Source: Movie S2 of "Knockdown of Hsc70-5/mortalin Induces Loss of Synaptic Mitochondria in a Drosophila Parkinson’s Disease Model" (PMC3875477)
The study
The authors use RNAi to lower Mortalin, a mitochondrial chaperone linked to Parkinson's disease, in different tissues of Drosophila melanogaster, and examine the effects on viability, behaviour, neurons and mitochondria.

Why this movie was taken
It is part of the behavioural description of adult flies. It shows a group of 5-day-old adults in which the pan-neuronal driver elav-GAL4 expresses the RNAi construct mort-GD (VDRC GD47745) against mortalin. Flies were kept at 18°C, a temperature at which the GAL4/UAS system is less active. A separate movie shows control flies expressing RNAi against the white gene. This is a single-panel colour view of whole flies, with no fluorescent marker reported; colours are not a readout. The frames carry no labels, clock or scale bar. Frame interval, playback speed, sex of the flies and the surface they are on are not stated for this movie.

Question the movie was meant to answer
What are the posture, locomotion and climbing behaviour of adult flies with pan-neuronal mortalin RNAi at this age?

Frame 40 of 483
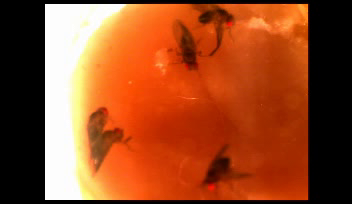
These are adult flies whose neurons, but not muscles, are targeted for mortalin knockdown. Mortalin is the mitochondrial Hsp70: it pulls newly made proteins through the inner membrane into the matrix and helps them fold there. Neurons depend on that supply because firing, synaptic release and long axons consume much ATP and calcium buffering. In a healthy fly, brain and nerve-cord circuits drive motor neurons that coordinate six legs, fold the wings flat over the abdomen and favour climbing against gravity. Keeping the flies at 18°C weakens GAL4 drive, so the test is whether partial neuronal loss of mortalin is enough to disturb these outputs by day 5.

Five flies are in view, and their wing posture differs. The fly in the upper middle keeps its wings folded back along the abdomen, whereas the lowest one holds both wings splayed from the body, and the fly at the top has a dark appendage, a drooping wing or long legs held together, hanging down beside it. Similar postures in pink1 and parkin mutants come with flight-muscle degeneration; here a neural origin is plausible, because pan-neuronal knockdown with another mortalin RNAi line gave abnormal wing posture and poor climbing in 4-day-old flies (PMC8526020). Brief wing extension or grooming could still look the same. One frame cannot show walking or climbing ability.

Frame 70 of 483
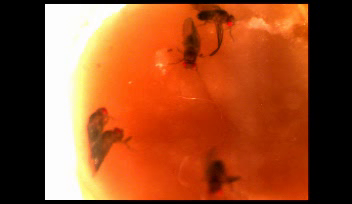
The flies' motor circuits can still move the body, but here they produce local adjustments and no walking across the surface. The upper-middle fly swings its abdomen and folded wings round while the visible feet on one side stay almost where they were, so its leg motor neurons are shifting the trunk over planted legs. Its wing outline blurs briefly midway, consistent with a quick movement or grooming. The lowest fly holds still at first, then turns quickly near the end and moves only a fraction of a body length. One wing still sticks out after the turn, which makes a passing wing extension less likely.

The top fly shifts its abdomen while the tip of its hanging appendage stays fixed, perhaps stuck to the surface. The two flies at the left edge barely move. Neurons short of mortalin could drive weak or poorly coordinated stepping, but resting, grooming or sticky food would also keep flies in place.

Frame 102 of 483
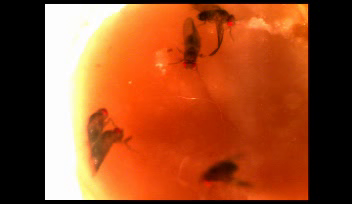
The lowest fly's leg motor circuits turn it on the spot, with no forward walking. Its trunk swings through roughly 60 degrees in all, most of it in one step midway and the rest in smaller steps afterwards. Its head shifts only a short way while its abdomen sweeps round behind, so the legs can still produce a coordinated turn. Its wings stay apart from the abdomen throughout, although the angle of the clearest one narrows. This persistence strengthens the case for a lasting wing-posture defect, probably faulty control of the wing-hinge steering muscles by mortalin-depleted neurons, but wings stuck out of place could look the same.

At the left edge, the upper fly reaches a foreleg toward its neighbour's head and keeps it there, so this nearly stationary fly can still move a limb. The upper-middle and top flies stay put with legs planted. This is far less activity than in the companion movie of *white* RNAi controls, where flies run across the field so fast that they smear along their path and most of those seen sharply keep their wings folded. Weak drive to walk therefore fits these knockdown flies better than an ordinary pace, although flies at rest can't be excluded.

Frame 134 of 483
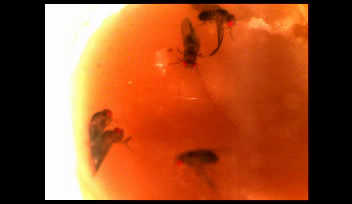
The lowest fly's leg motor circuits now carry it across the surface, the first clear displacement so far. It first turns by roughly 20 degrees, then moves head-first in every new view, ending roughly two-thirds of a body length away and partly to one side of its starting heading. Neuronal mortalin knockdown therefore hasn't abolished stepping or steering in this fly. Its longest stride between successive views is only about a third of a body length, slow beside the control flies. Weak descending drive to the leg circuits, or failing motor output, could cause this.

One wing still projects steeply from the body at the end of the walk. This posture outlasting changes in leg activity further weakens the case for a brief wing extension or grooming, but doesn't separate faulty neural control from a stuck or damaged wing.

The upper fly at the left edge takes its foreleg away from its neighbour's head, where it had been resting, and holds a thin limb out in front of itself before its head tips forward. The upper-middle fly only sways slightly over planted legs, and the top fly stays put.

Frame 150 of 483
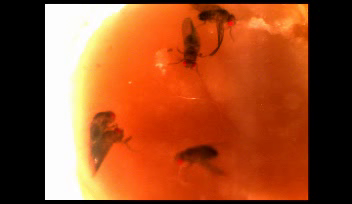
The lowest fly stops walking and makes small postural adjustments, with its head almost in place. Its projecting wing swings back toward the abdomen over two successive views, with a turn or roll of the trunk of only a few degrees. The wing therefore seems able to move at the hinge, which argues against one rigidly stuck in place, although the body's tilt could account for part of the change. It still doesn't fold flat. Mortalin-depleted neurons may be giving the hinge muscles too little or poorly balanced drive to complete and hold the folded position, but a damaged hinge or passive movement with the trunk remains possible.

At the left edge, the upper fly shifts its head slightly, and thin limbs, probably its forelegs, become distinct between it and its neighbour. This could be contact or grooming, and shows limb control without walking. The upper-middle and top flies stay put, including the top fly's hanging appendage. No fly climbs.

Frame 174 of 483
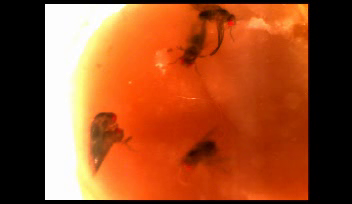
Two flies' leg circuits now pivot their bodies without walking. After staying nearly still, the upper-middle fly swings its abdomen and wings toward the top fly over several small steps, while its head and visible feet stay almost in place. Its leg motor neurons can therefore still shift the trunk over planted legs. Its wings end blurred, with one edge darker, so the trunk has probably tilted or the wings moved; this isn't clear evidence of a wing-posture defect.

The lowest fly tilts gradually, then turns faster at the end. Its wings now diverge on both sides of the abdomen, the previously faint one becoming distinct. Splaying on both sides makes damage to a single wing a less complete explanation and fits poor neural control of both hinges, although the blur means active wing movement is possible. Body roll may also explain more of the earlier apparent wing folding than I suggested.

The top and left-edge flies make only slight shifts. None climbs, but the interval doesn't show whether they can't or simply aren't trying.

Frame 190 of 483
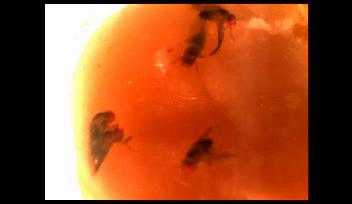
The lowest fly completes its turn and then holds still with both wings away from its abdomen. Its trunk turns about another 15 degrees early in the interval; both wings then become distinct and keep nearly the same wide angle. Active wing movement, which I left open because of the earlier blur, is therefore a less likely explanation, as is a tilt of the trunk alone. A sustained, two-sided splay fits poor neural control of the muscles that retract the wings, probably from mortalin-depleted motor circuits, but damage at both hinges, or to the muscles themselves, would look similar.

The upper-middle fly rocks its abdomen and wings slightly with its head nearly in place, while one leg beside the thorax becomes indistinct, probably drawn in or lifted. At the left edge, the upper fly draws its head slightly away from its neighbour. These are limb and postural adjustments without walking; the top fly stays put and none climbs.

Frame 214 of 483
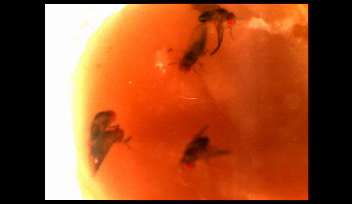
The upper-middle fly's leg motor circuits move its trunk without starting a walk. Its whole body blurs in one view, probably from a quick movement or from rising out of focus. It settles with its head slightly further forward while the visible foot on one side stays planted. A leg on the other side leaves its place beside the top fly's hanging appendage, and by the end a bent limb, probably a foreleg, shows beside the head. These movements could be repositioning or the start of grooming. Its wings, now clearer, trail back over the abdomen, so the earlier blur probably did not reflect splaying.

The lowest fly makes a small shift, yet both wings stay wide apart. This persistence fits a lasting failure of wing retraction in this fly, but still can't separate faulty neural control from hinge or muscle damage. The top fly lowers its abdomen slightly while the appendage keeps its bent shape and its tip stays fixed. A planted foot would do that as readily as a stuck tip, since the thorax hardly moves either. The left-edge pair barely move, and none climbs.

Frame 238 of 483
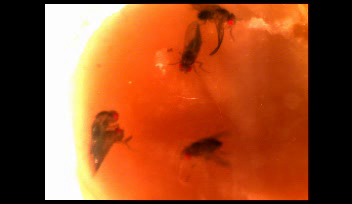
The lowest fly's leg motor circuits produce another turn on the spot. It holds still at first, leans slowly, then swings its abdomen round quickly at the end, turning about 30 degrees while its head moves only a little. This slow-then-fast sequence resembles its earlier turn and may reflect a shift of load between legs before they step. Both wings remain splayed and rotate with the trunk at a similar angle to it, so they are being carried round, with no sign of retraction. That again fits weak neural control of the hinge muscles, but hinge or muscle damage would also leave the wings passive.

The upper-middle fly swings its abdomen away from the top fly in small steps over a planted foot, with its wings folded neatly. Wing splaying is thus not shared by all these knockdown flies. At the left edge, the upper fly makes a small head shift. The top fly moves its abdomen slightly, its appendage tip still fixed. None walks away or climbs.

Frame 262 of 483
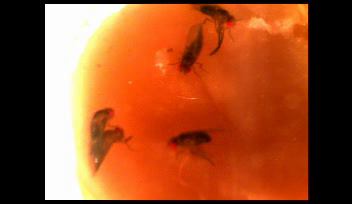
The lowest fly's leg circuits carry it across the surface again, by a little under half a body length. It moves mainly head-first but also drifts sideways while its trunk turns slightly, so this fly can still combine stepping with steering. It advances in every new view, so its apparent halts are repeated video frames rather than pauses in leg drive. One wing remains splayed during walking. The other thins to a line running back past the abdomen, probably seen edge-on as the trunk rolls, so it isn't clear evidence of retraction.

Near the end, the upper-middle fly's abdomen and folded wings swing back toward the top fly over planted forelegs, as the top fly tilts its abdomen and a leg, probably its hindleg, lies at the neighbour's wing tips. Touch could have triggered a leg reflex, but the timing alone can't show who responded. The upper left-edge fly gradually draws its head away from its neighbour. None climbs.

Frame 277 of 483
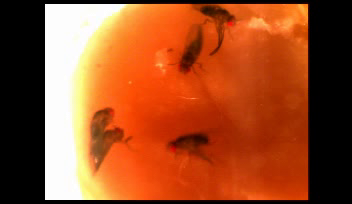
The lowest fly's leg circuits stop carrying it forward and leave only a slight sideways shift. Its head and trunk move together, by about a tenth of a body length toward the side of its splayed wing, with almost no turn. This is probably load moving between planted legs after the walk, though the legs are too blurred to exclude a small sidestep. The splayed wing keeps its angle, while the edge-on one fades as the body shifts. A slight roll or loss of focus probably explains that, so it isn't evidence of wing retraction.

At the left edge, the lower fly keeps its body and the forked limbs in front of its head, probably forelegs, in place. Its legs may be braced on the surface, but lack of movement can't separate that from being stuck, paralysed or dead. The upper-middle and top flies essentially hold their postures, and none climbs.

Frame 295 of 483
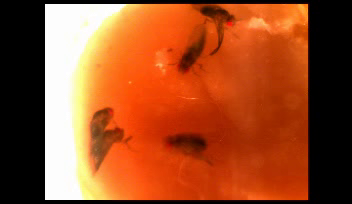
The lowest fly's leg circuits make another small turn on the spot, without resuming the walk. Its abdomen first drops slightly to the side of the splayed wing. Then, in one step, its head moves a little the other way and its trunk turns by roughly 10 to 15 degrees. Its body is blurred at that step while its neighbours remain sharp, so it was either moving or lifting its trunk. The splayed wing's tip hardly moves and still projects beside the abdomen; the narrower wing outline therefore isn't evidence that the hinge muscles have retracted it.

The upper-middle fly swings its abdomen and folded wings slightly further toward the top fly over planted legs, again using its legs to shift load. The top fly swings the thin foreleg below its head forward while its hanging appendage stays put, so it too can move a limb without walking. At the left edge, a thin limb, probably a foreleg, shows between the upper fly and its neighbour. None climbs.

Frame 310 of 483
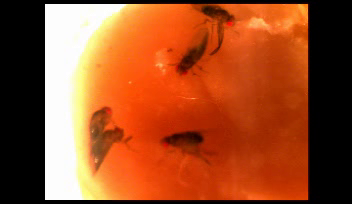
The lowest fly's leg circuits turn it again without resuming the walk. Early on its trunk sharpens and settles, so the preceding blur was brief, and then it nearly holds still. Late in the interval, its abdomen swings toward the upper flies by roughly 15 degrees while its head moves only slightly. A second thin process then appears beside the splayed wing, probably a hindleg stretched out in support or while stepping. The wing on the far side also becomes visible again, trailing past the abdomen, so its earlier disappearance was not retraction. This fits lasting weakness of wing folding, but damaged hinges remain possible.

The upper-middle fly shifts its head slightly forward over planted feet. The top fly moves its abdomen a little, and thin legs become distinct around its neighbour's wing tips, so it retains leg control. The upper left-edge fly slowly draws its head away from its neighbour, whose forked forelegs stay put. None climbs.

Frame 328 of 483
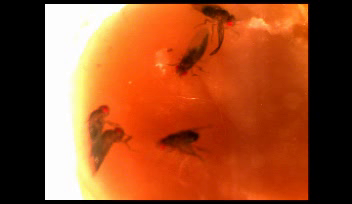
The lowest fly's leg circuits turn it further in the same direction, in two small steps that total roughly 10 degrees, while its head and trunk edge forward by less than a tenth of a body length. The far-side wing becomes a distinct thin line running past the abdomen, and the near-side processes still project, leaving the rounded abdomen tip uncovered between them. Its wings thus stay unfolded through another turn, which fits lasting weakness of retraction but doesn't locate the fault in neurons, muscles or hinges.

At the left edge, the upper fly draws its head back, and a limb, probably a foreleg, now clearly spans to its neighbour's head. A faint limb segment also shows just beyond that head, perhaps the tip of the same foreleg reaching past it. The neighbour's own head and forked forelegs stay in place, so it gives no visible response to the contact. The upper-middle and top flies essentially hold their postures, and none climbs.

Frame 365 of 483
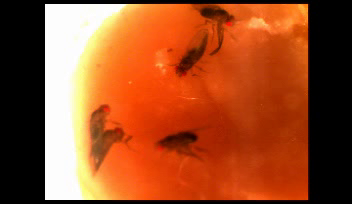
The flies' motor systems mostly maintain posture, with only small shifts of load over the legs. The lowest fly creeps head-first by less than a tenth of a body length, with almost no turn. Its thin far-side wing and the near-side processes still project around the uncovered abdomen, so this near-standstill brings no wing folding either. That extends the case for lasting poor retraction without showing whether neurons, muscles or hinges are at fault.

Late on, the top fly's head and trunk shift slightly while its appendage tip stays fixed, as a planted or a stuck tip would. The upper left-edge fly moves its head and foreleg slightly, so that limb control persists. The upper-middle fly holds its folded-wing posture. None climbs; weak locomotor drive could explain this low activity, but so could rest.

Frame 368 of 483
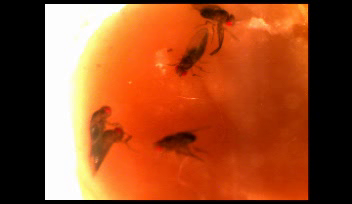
The upper left-edge fly's neck and leg motor circuits lower its head slightly toward its neighbour, partly reversing its earlier withdrawal. Its limb, probably a foreleg, also changes from a straight bar to a more bent shape close to the neighbour's head. The neighbour's body and forked forelegs stay put, so it shows no reply to the approach; being stuck, paralysed or simply at rest would all look like this.

The lowest fly edges head-first by only a few hundredths of a body length, its wings still unfolded, so its slow creep continues without becoming a walk. All these shifts appear together after near-identical views, so repeated video frames probably make them look more sudden than they were. The upper-middle and top flies hold their trunks nearly still, with their legs merely showing more clearly. None climbs.

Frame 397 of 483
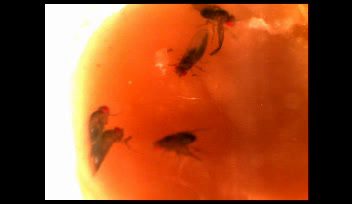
The upper left-edge fly's leg motor circuits release its foreleg from beside its neighbour's head and swing it out in front of its own. Its head first eases back slightly, while the limb still spans the gap. Late in the interval the limb leaves that gap and reappears as a thin, straight process pointing away from the body. The faint segment beyond the neighbour's head goes at the same time, so it was probably the tip of this foreleg. The neighbour's own head and forked forelegs stay in place, before and after the release. The upper fly can therefore still move a single leg in a controlled way without walking, so its immobility isn't paralysis, and low locomotor drive or ordinary rest would both fit. The lower fly offers no such evidence.

The lowest fly stays in place. Its far-side wing line dips slightly toward the body axis, a change small enough to come from trunk roll, and its wings remain unfolded. The upper-middle and top flies hold their postures, and none climbs.

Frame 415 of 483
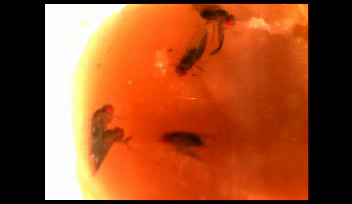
The lowest fly's leg circuits reverse its earlier turn, and its trunk shifts backward as it does so. It first drifts slightly tail-first, then swings its head toward the upper flies and its abdomen the other way, through roughly 20 degrees in all. Its trunk ends about a tenth to a sixth of a body length further back, after its head has eased slightly forward again. Its legs can therefore steer both ways, although a backward push over planted feet and true backward stepping look alike here. The far-side wing fades and now lies nearly in line with the abdomen, but the whole body is blurred, probably by trunk lift or roll, so this isn't clear evidence of retraction.

The upper left-edge fly moves its head forward, while its foreleg becomes indistinct and then reappears angled slightly toward its neighbour, another controlled limb movement without walking. The neighbour and the upper two flies hold their places, and none climbs.

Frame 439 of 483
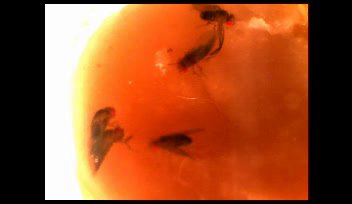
The lowest fly's leg circuits carry it head-first again by about a quarter of a body length, and turn it roughly 20 degrees, mostly undoing its last turn. It tilts slightly further in the old direction, then reverses while advancing, so its legs can quickly rebalance steering. At the end both wings stand clearly apart around an uncovered abdomen; the far-side wing's earlier fading was therefore not lasting retraction. Splaying that survives walking and turns in both directions still fits poor drive to the hinge muscles, but hinge or muscle damage remains possible.

The upper-middle fly swings its abdomen and folded wings about 20 degrees toward the top fly's hanging appendage, its foreleg staying planted. The top fly's legs near those wing tips shift too, so touch may contribute. The upper left-edge fly lowers its head, and its outstretched foreleg disappears as limbs, probably its own, show again beside its neighbour's head, perhaps renewed contact or grooming. None climbs.

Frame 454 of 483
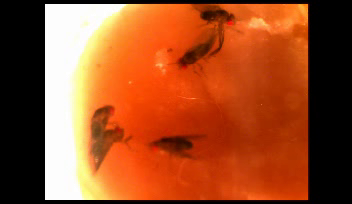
The lowest fly's leg circuits turn it roughly 10 degrees without continuing the walk. Its abdomen swings away from the upper flies in one step while its head barely moves. The far-side wing rotates with the trunk, while the near-side one looks shorter and a little closer to the abdomen. Trunk roll could explain that, so it isn't clear evidence of folding. The wings remain apart after the turn.

The top fly's thin foreleg shows more clearly below its head, probably extended further, so it still moves a limb without walking. Its hanging appendage keeps its bent shape meanwhile. It is darker and broader than the thin legs beside it, which would suit a drooping wing, but two long legs held together and planted would look alike. It is therefore weak evidence for a second wing defect.

The upper-middle fly moves its head slightly over planted feet, wings folded. At the left edge, the upper fly's head draws back slightly, its limb spanning the gap to its neighbour. None climbs.

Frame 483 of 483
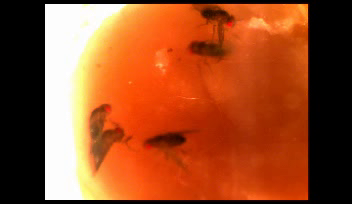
The upper-middle fly's leg circuits make its largest reorientation since the early movie. After only small shifts, its trunk swings through roughly 45 degrees in two steps, the second coming at the end. Its head moves about half a body length toward the top fly, so this is more than its usual abdomen swing over planted legs. Its body now covers the bent lower end of the top fly's hanging appendage, while the straight upper part stays as it was. Contact with that appendage could have prompted the turn, but the top fly hardly moves and a spontaneous turn would look the same.

The lowest fly creeps head-first by under a quarter of a body length and turns slightly. Its far-side wing blurs and then reappears, while the near-side one, if not a leg, stands further out, so splaying persists to the end. The upper left-edge fly draws its head back, while its lower neighbour still holds its place.

Overall, stepping and limb control survive knockdown, but sustained walking and climbing never appear. The *white* RNAi controls, by contrast, run right across their field. That supports reduced locomotor drive under knockdown, although how the flies were handled isn't known and rest can't be fully excluded.

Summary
Mortalin imports and folds proteins in mitochondria, supporting the ATP and calcium handling that motor circuits need. RNAi targets it in neurons only, and 18°C weakens the drive, so knockdown is probably partial; this movie doesn't measure it. Five adults mostly hold still and make short adjustments. The lowest fly turns on the spot (frames 70–102), walks briefly (by 134, 262 and 439), and ends roughly one and a half body lengths from its start. Its wings are splayed at frame 40, clearly on both sides at 174–190, and at least one still projects at 483, through walking and turning. The upper-middle fly pivots over planted legs with folded wings, then reorients by about 45 degrees at the end. The top fly moves its abdomen and legs in place. Of the left-edge pair, the upper moves its head and foreleg (102, 368, 397), but the lower shows no clear movement of its own. Thus leg circuits still work in most of these flies, but sustained walking never appears. The file shows a new view only about every eight frames, so pauses and speeds within that span can't be judged.

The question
The movie, compared with its control, answers this partly. For posture, one fly has persistent wing splaying (40, 190, 368, 483), while the upper-middle fly folds its wings normally (40, 277, 368), so the trait isn't shared by all; the top fly's dark hanging appendage may be a drooping wing or legs, and the left-edge flies can't be judged well. For locomotion, four flies visibly move parts of their bodies, but only the lowest walks any distance (by 134, 262, 439), by at most about a third of a body length between successive views. In the control movie, *white* RNAi flies run through the whole field, often smeared along their path, and most seen sharply have folded wings. Knockdown flies are therefore much less active, though filming speed and handling are unstated. Climbing isn't answered: none is seen, but surface orientation is unknown and no fly is challenged. Elsewhere, later-onset pan-neuronal knockdown with another line caused severe climbing defects and abnormal wing posture at 4 days, and restoring mortalin in neurons improved both (PMC8526020). That favours a neural cause, which this movie alone can't separate from wing damage.

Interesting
1. The lowest fly walks and steers while its wings stay apart, so the wing-holding system may fail before leg circuits. I'm confident of the splaying, not its cause. Blind scoring of many knockdown and *white* RNAi flies, imaging of hinge muscles and recording from their motor neurons could locate the fault; restoring an RNAi-resistant mortalin in motor neurons alone would test whether those cells suffice.

2. The left-edge flies' rear ends stay together throughout (40 to 483). The upper moves its head and foreleg; the lower's head and forked forelegs keep their place even when a limb reaches its head (102, 328, 368). They could be mating, or stuck to food or each other, and the lower one could be paralysed or dead. I'm sure of the fixed position, unsure why. Sexing them, following them until separation and retesting on dry surfaces would help.

3. The upper-middle fly repeatedly swings near the top fly's legs or appendage (262, 439, 483). Touch may release stepping that spontaneous drive doesn't; confidence is low. Controlled touch of both genotypes, filmed at known speed, would compare evoked with spontaneous walking.

